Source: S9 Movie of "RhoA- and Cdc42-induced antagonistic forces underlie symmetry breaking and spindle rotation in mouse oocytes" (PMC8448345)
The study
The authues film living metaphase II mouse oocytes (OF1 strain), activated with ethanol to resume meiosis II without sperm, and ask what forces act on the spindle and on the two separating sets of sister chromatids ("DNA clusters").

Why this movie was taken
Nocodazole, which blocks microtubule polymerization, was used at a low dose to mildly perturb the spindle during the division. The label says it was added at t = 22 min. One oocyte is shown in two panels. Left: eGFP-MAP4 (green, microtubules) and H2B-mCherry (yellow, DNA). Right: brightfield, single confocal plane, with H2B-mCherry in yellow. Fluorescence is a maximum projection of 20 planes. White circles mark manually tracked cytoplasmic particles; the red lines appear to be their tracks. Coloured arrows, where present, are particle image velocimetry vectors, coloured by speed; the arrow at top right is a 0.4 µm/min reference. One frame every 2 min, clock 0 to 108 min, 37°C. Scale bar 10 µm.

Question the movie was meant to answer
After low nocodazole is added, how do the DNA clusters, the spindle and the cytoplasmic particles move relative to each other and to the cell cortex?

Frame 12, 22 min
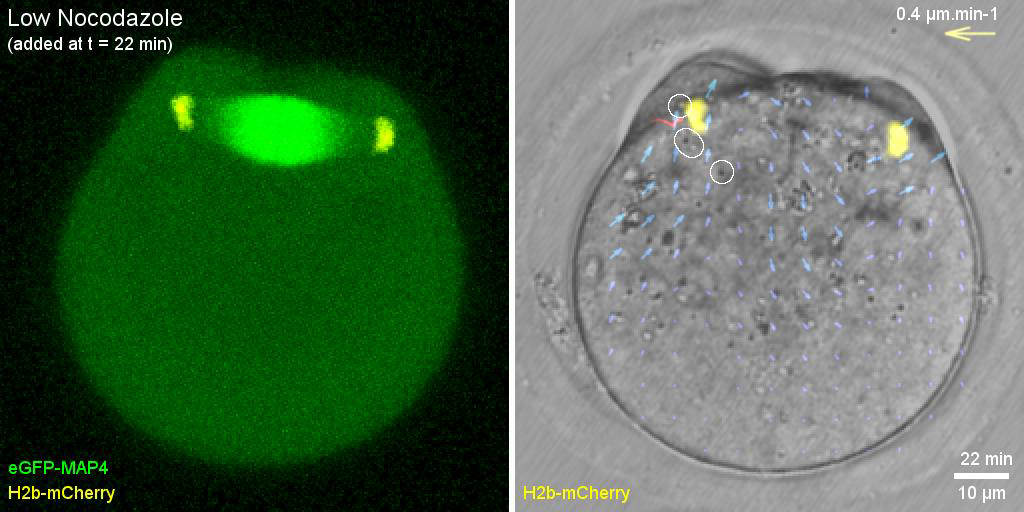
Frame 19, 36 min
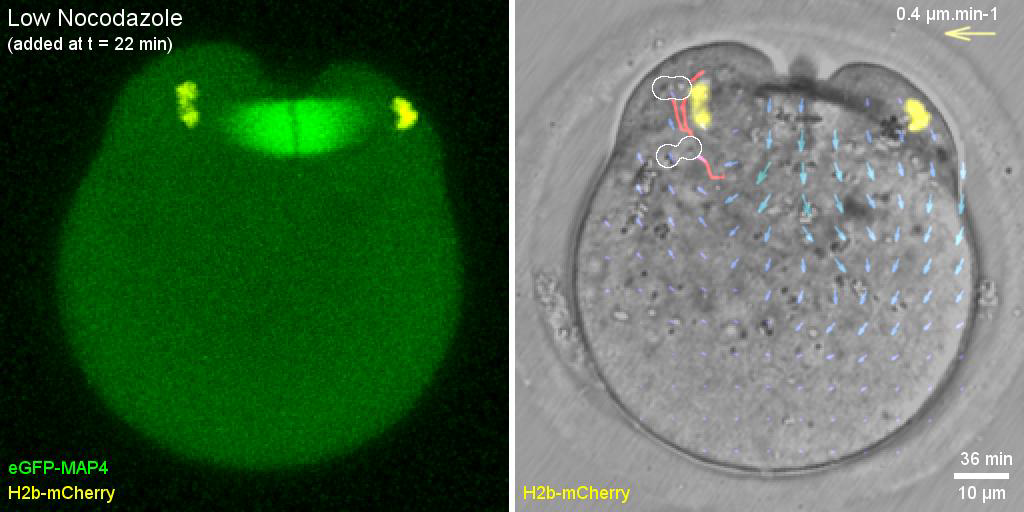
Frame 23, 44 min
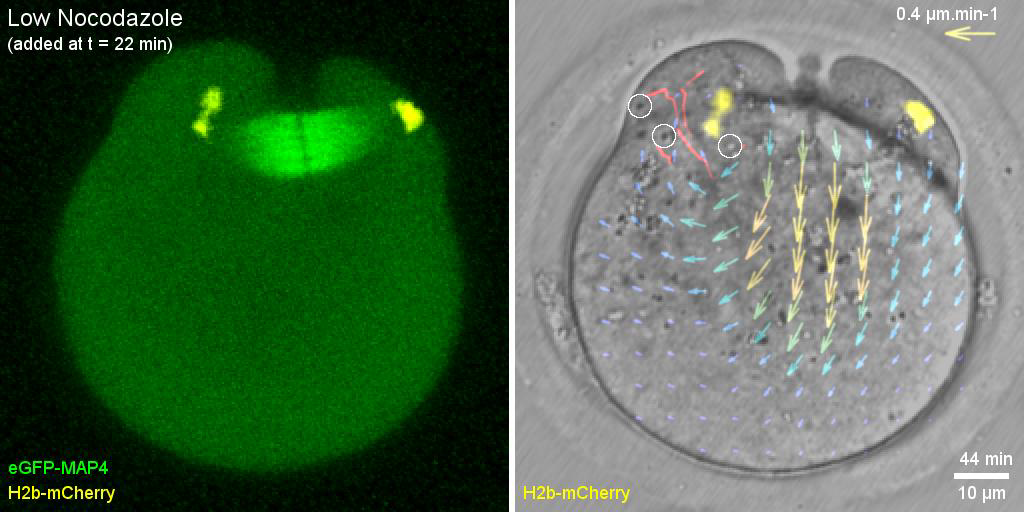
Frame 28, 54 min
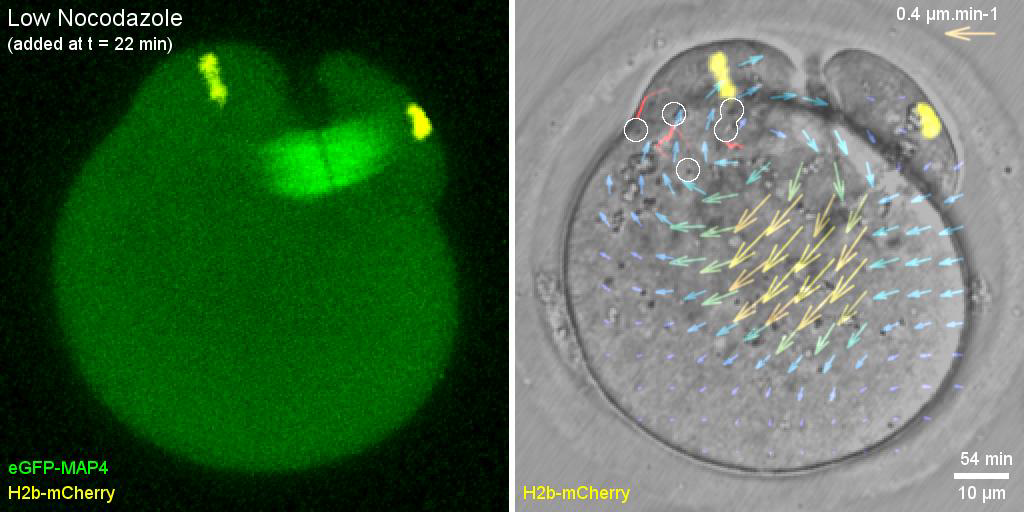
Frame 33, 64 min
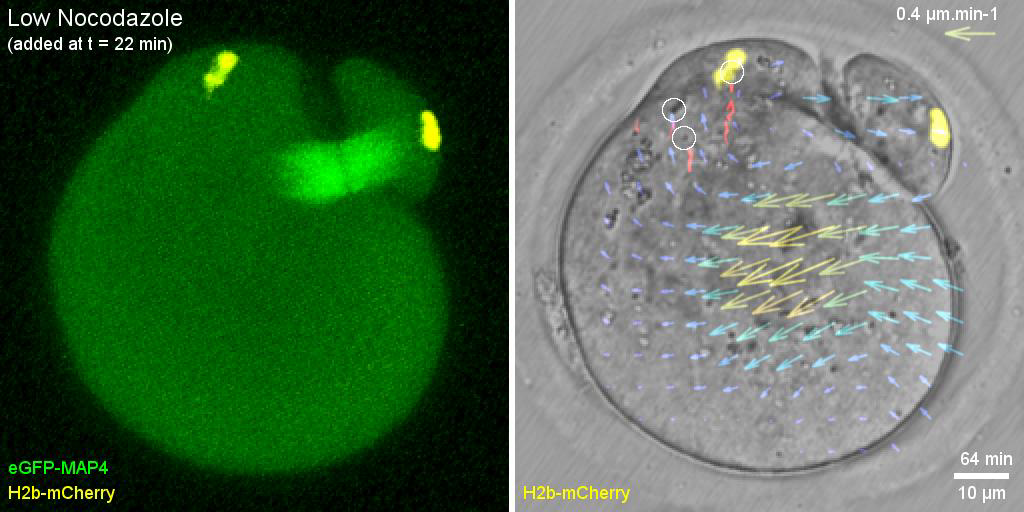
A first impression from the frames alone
One-sided uncoupling: the spindle stays with the polar body cluster and loses the egg-side cluster. Seen: the gap between the first cluster and the spindle end grows from about 4 µm at 22 min to 20 µm at 54 min and 31 µm at 104 min, while the second cluster stays close to its spindle end. Spindle length stays near 22-25 µm, so late cluster separation is not spindle elongation. Nocodazole is present on both sides. Inference: the two ends carry different loads. The furrow drives the spindle away from the first cluster, so links may fail there first, or the second cluster may simply be carried with the spindle into the polar body.

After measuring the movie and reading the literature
Drug-treated egg spindle leaves one chromosome set behind
In one dividing mouse egg given a microtubule drug, visible microtubules beside the chromosomes fade about equally at both ends of the spindle, yet only the chromosome set that stays in the egg is left far behind; the paper already shows this detachment.

The cause of the one-sided loss cannot be tested with this movie: there is one treated oocyte, no view of single kinetochore fibres and no ablation.

What is seen is clear. After low nocodazole the spindle ends up with the polar body cluster and far from the egg cluster. The egg-side gap grows from 4.1 µm at 22 min to 15.2 µm at 54 min and 28.5 µm at 104 min; the other falls from 5.4 to about 2 µm at 80 min. Spindle length stays at 25-28 µm, so the rise of cluster separation to 54 µm is not elongation. The reader's 20 µm at 54 min is too high.

The process is not one-sided at first. From 22 to 46 min the gaps match within 0.35 µm on average, and MAP4 beside the clusters fades equally towards cytoplasmic level (mean difference 0.005, SD 0.047, 13 frames). The ends diverge from 48 min. One untreated oocyte keeps both gaps small and MAP4 above background.

Several measurements weaken a simple account in which both ends are freed and the furrow pushes the spindle away. The egg cluster still followed the spindle until 46 min, so a link or shared flow outlasted most of the MAP4 signal. Between 46 and 54 min the cluster's return to its protrusion and the spindle's movement contribute about equally, while the furrow tip did not close on the spindle. Later gap growth to 66 min is mainly spindle movement. The control's polar body end is already closer and brighter, so an inherent difference may help. Links that fail first on the egg side, below MAP4 detection, also remain possible. I put the movement explanation at about even odds.

From about 84-88 min the polar body cluster slides sideways in the polar body, trailing a thin DNA strand. Polar body blebbing makes the cause uncertain.

The central event is the paper's own. Fig 5A shows this oocyte with its internalized cluster detached and the spindle beside the other; Fig 5B marks the detachment; Fig 5C has eight oocytes selected for it. In what I read, the paper does not compare the two ends. Androgenetic embryo work saw microtubules only in the polar body under low nocodazole, without segregation. The finding is real and mostly already shown; what remains is a timing detail from one oocyte.

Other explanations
1. Residual links below detection fail first on the egg side under load (the reader's first idea). For: that cluster followed the spindle until 46 min, then broke away; only that gap runs away. Against: no MAP4 difference between ends before the break. Not excluded; about 30%.
2. The polar body end has stronger or more stable links. For: in the 1 control that end is closer (2.4-3.1 vs 3.8-5.2 µm) and brighter (1.36-1.87 vs 1.23-1.35) from 16 min; in the treated oocyte cluster and spindle move out together, and MAP4 there rises to 1.46 at 82 min. Against: the rise follows gap closure, so the window samples spindle signal; the cluster later slips sideways. About 20%, can coexist with the others.
3. Spindle elongation: rejected, length constant.
4. Threshold, focus or bleaching artefact: rejected for the 10-30 µm egg gap (all usable thresholds, and by eye). Gaps of 2-8 µm do shift with threshold and saturation.
5. Normal anaphase: rejected for the large gap (control separation peaks at 36.7 µm and falls to 33); opening to 4-5 µm is partly normal.

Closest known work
Nearest: PMC8448345 (the source, opened): same oocyte, same detachment; it does not compare the two spindle ends. What is left as new is only the gap and MAP4 timing in one oocyte.
PMC7162913 (opened, passages): 0.08 µg/ml nocodazole in activated mouse eggs; small spindle, microtubules seen only in the polar body. Same drug and spindle fate; differs because chromosomes do not segregate, so no cluster is left behind.
PMC3179692 (opened, passages): cortical protrusion forms without spindle microtubules, midzone furrowing aids rotation. Supports two forces; no detachment in anaphase.
PMC2664963 (opened, passages): poleward movement without kinetochores; background.

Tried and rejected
Threshold 90 merges spindle and cytoplasm; values discarded. The first control segmentation caught burnt-in text; redone. Gap-minimum MAP4 fails when cluster and spindle touch; replaced by fixed windows. The late MAP4 rise at the polar body end is not read as regrowth. The furrow tip outline is coarse, and its 22 min point is clearly wrong. My earlier statement that the furrow pushes the spindle during the divergence is withdrawn as unsupported. Polar body blebbing from about 90 min confounds the late slip. Eight literature searches run; no other one-sided anaphase detachment found.

